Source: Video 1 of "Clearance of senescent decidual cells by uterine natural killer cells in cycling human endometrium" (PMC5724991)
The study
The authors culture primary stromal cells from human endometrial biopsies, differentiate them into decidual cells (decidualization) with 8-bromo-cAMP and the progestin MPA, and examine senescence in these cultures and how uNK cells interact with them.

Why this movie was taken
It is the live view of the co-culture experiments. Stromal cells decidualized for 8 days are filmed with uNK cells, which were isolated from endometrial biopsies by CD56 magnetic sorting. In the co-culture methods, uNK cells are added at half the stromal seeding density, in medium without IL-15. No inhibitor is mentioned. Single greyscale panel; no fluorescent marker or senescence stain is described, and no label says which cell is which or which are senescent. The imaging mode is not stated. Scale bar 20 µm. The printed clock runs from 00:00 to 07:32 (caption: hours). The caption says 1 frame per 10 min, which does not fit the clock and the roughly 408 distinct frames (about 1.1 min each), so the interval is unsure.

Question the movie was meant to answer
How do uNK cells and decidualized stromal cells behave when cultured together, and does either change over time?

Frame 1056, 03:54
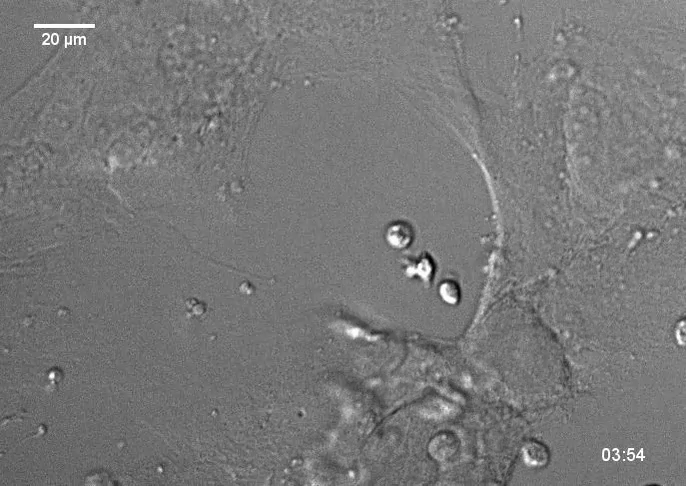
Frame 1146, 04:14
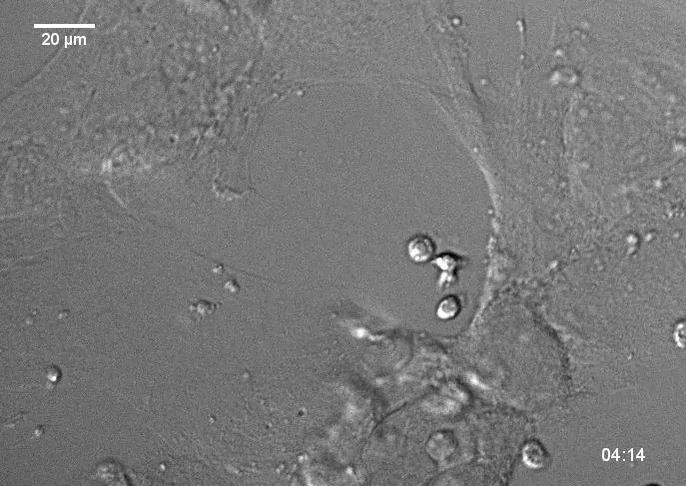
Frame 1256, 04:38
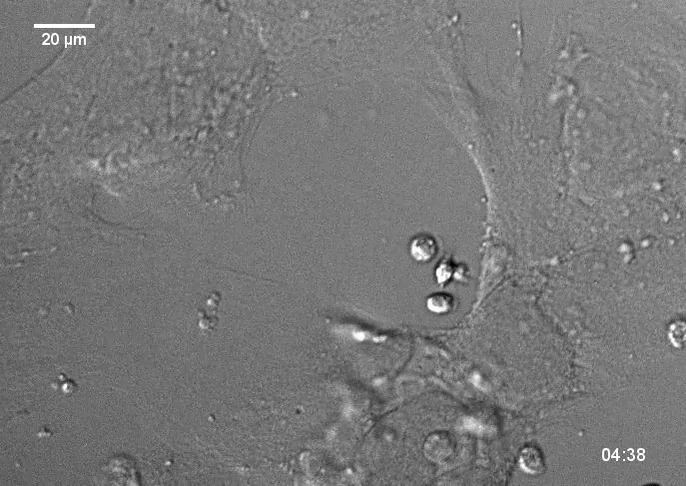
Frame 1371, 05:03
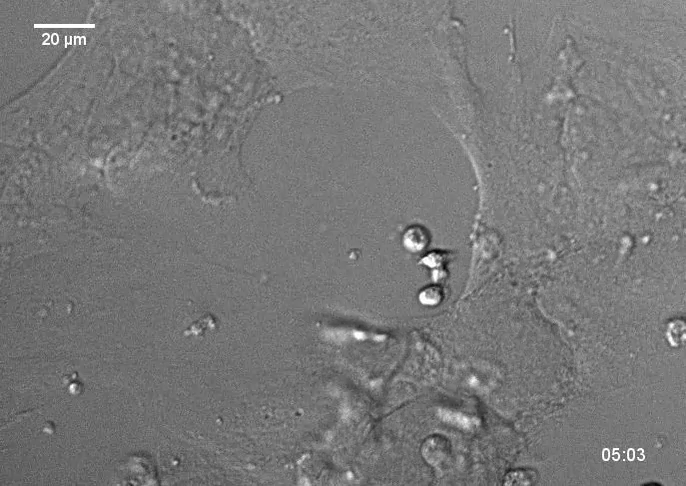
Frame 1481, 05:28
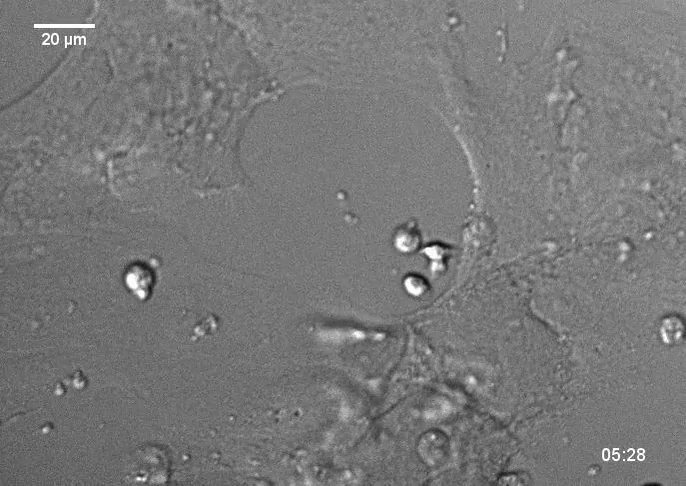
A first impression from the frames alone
Lymphocyte-sized cells add end to end in a straight chain that runs nearly parallel to the vanished stromal thread. Frames: the third, fourth, fifth and finally the large round body are added one after another at the free end, giving a near-straight row instead of a compact clump. By eye, the row has nearly the same slope as the last thread seen at 03:39-03:52 and lies only about 5-10 µm from it, although the thread is gone by 03:54. The notes describe a chain but give no reason for its line. Inference: the retracted stroma may have left adhesive matrix or membrane fibres too thin to see, so that stromal failure lays down a track for uNK capture. The dull alternative is that carried cells simply stack upstream along the flow. The sixth cell, which came by a different path, joined beside the row, which fits either reading.

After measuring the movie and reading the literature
Drifting cells pile up in a row
In one movie, four round bodies line up over a gap in a decidual cell layer almost parallel to a stromal thread that had snapped, but the row sits about 5-9 µm to one side of the thread's line and slides as a unit, so stacking at first contact along a shared approach path explains it better than a sticky track left by the thread; what carries the bodies is untested.

What cannot be tested comes first. There is one row in one movie, with no beads, labels or second field, and speck tracks beside the row were too few for a flow map. The cause of the motion is therefore inference.

The geometry is real. After the last stromal thread breaks (between frames 1053 and 1057), four of the seven large bodies that arrived stand in a nearly straight row. The thread ran at 22.8 degrees; the row starts at 28.7 and settles at 22.4-24.4. The first link, to the star-shaped cell, is much steeper.

A track left by the thread is not supported. All four docked 5.8-12.9 µm from the thread line, on the same side, with a cell radius of 4-5 µm. The first docked as the thread was still visible, on the star-shaped cell. Late in the movie three of three tracked row cells shift 5.5-6 µm together while an adherent clump, noisy by about 1.3 µm, stays put. A line filter that gives -2.8 on the thread gives about -0.3 afterwards. Two of three later windows do keep a faint dip about 2 µm off the line, near 3 robust SD, but opposite-sign excursions in the same scans are as large. A faint or invisible remnant is thus not excluded.

Stacking needs no track. Five of seven bodies use a high arc from the lower left that turns towards one pocket; the first did so before the thread existed as such, and the four later ones make the row. The two that came lower docked off the row. Specks enter the same pocket (one usable track), and by eye one sticks to the third cell where the next cell later joins. Bodies that share a path and stick at first contact build a row towards their source.

Several measurements do not favour simple flow. Three bodies stall near entry before moving. Six-step arrival directions are 20 and 10 degrees for c3 and c4, but -28 and -21 for c5 and c7, which turn only in their last steps. Neighbours share steps along the row but c4 and c5 do not across it. Slow active gliding or brief adhesion therefore stays possible for these seven bodies.

The paper cites the movie only for clearance, and Figure 5 and its supplement show end-point assays. The follow-up study PMC8251835 describes no such rows in the passages read. What remains is an undescribed pile-up: low interest, and a caution against reading this one gathering as recruitment.

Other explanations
1. Adhesive matrix or membrane track left by the thread (about 8%). For: parallel to 1-2 deg; weak dark dips remain 5-7 px (about 2 µm) off the line in 2 of 3 long medians (-0.29 and -0.34, about 3 robust SD), and weak fits of about 20 deg just after the break. These lie between the thread line and the row. Against: the dips are of the size of the opposite-sign excursions in the same scans (+0.29 to +0.40), and the third window has its minimum elsewhere (24 px); the filter gives -2.8 for the real thread. All 4 docking sites lie more than a cell radius from the line; c3 docked as the thread was still visible; the arc was used before the thread; the row slides. A bare matrix film would not be visible, so it is not excluded.
2. Active uNK homing or gliding (about 15%). For: stalls then movement, late turns. Against: bodies stay round, and specks reach the same pocket and the same side of c3.
3. Shape of the clearing aligning thread and approach alike: compatible with the best explanation. One other thin line at lower left also fits at 15-20 deg (weak).
4. Registration or splice artefact (about 1%): stroma step SD 0.2-0.3 px, offsets visible in raw frames. Stroma itself drifts by tens of px over the movie, so the thread's last position is a fixed image line, not a tissue-fixed one.

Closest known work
Nearest opened: PMC5724991 (source, passages opened): same co-culture, cell-free islets; no rows or tracks. PMC8251835 (passages opened): follow-up uNK-decidual co-culture with clearance measured by SA-β-Gal and clusterin; no rows in the passages read.
Not opened: PMC11473597 and PMC9786993 (listings), retraction fibres and migrasomes as remnants with signalling roles, the precedent for the proposed track. A search for flow-built chains returned nothing relevant.
What is left as new: only an undescribed row of 4 bodies in one movie, with no shown biological cause.

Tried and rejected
Phase correlation failed on an argument, replaced by windowed cross-correlation. First wide thread search locked on to cells, replaced by a local search, whose right-hand fits after 1057 lock on to cells or edge and are ignored. Speck fields: no output, mostly cells, too few. Guided speck tracking: 4 of 5 tracks jumped to cells or lost the speck; late specks are by eye from a check. A check gave no output, rerun smaller. Not run: a full angle-and-offset line search with a proper null for the faint dips after the break.

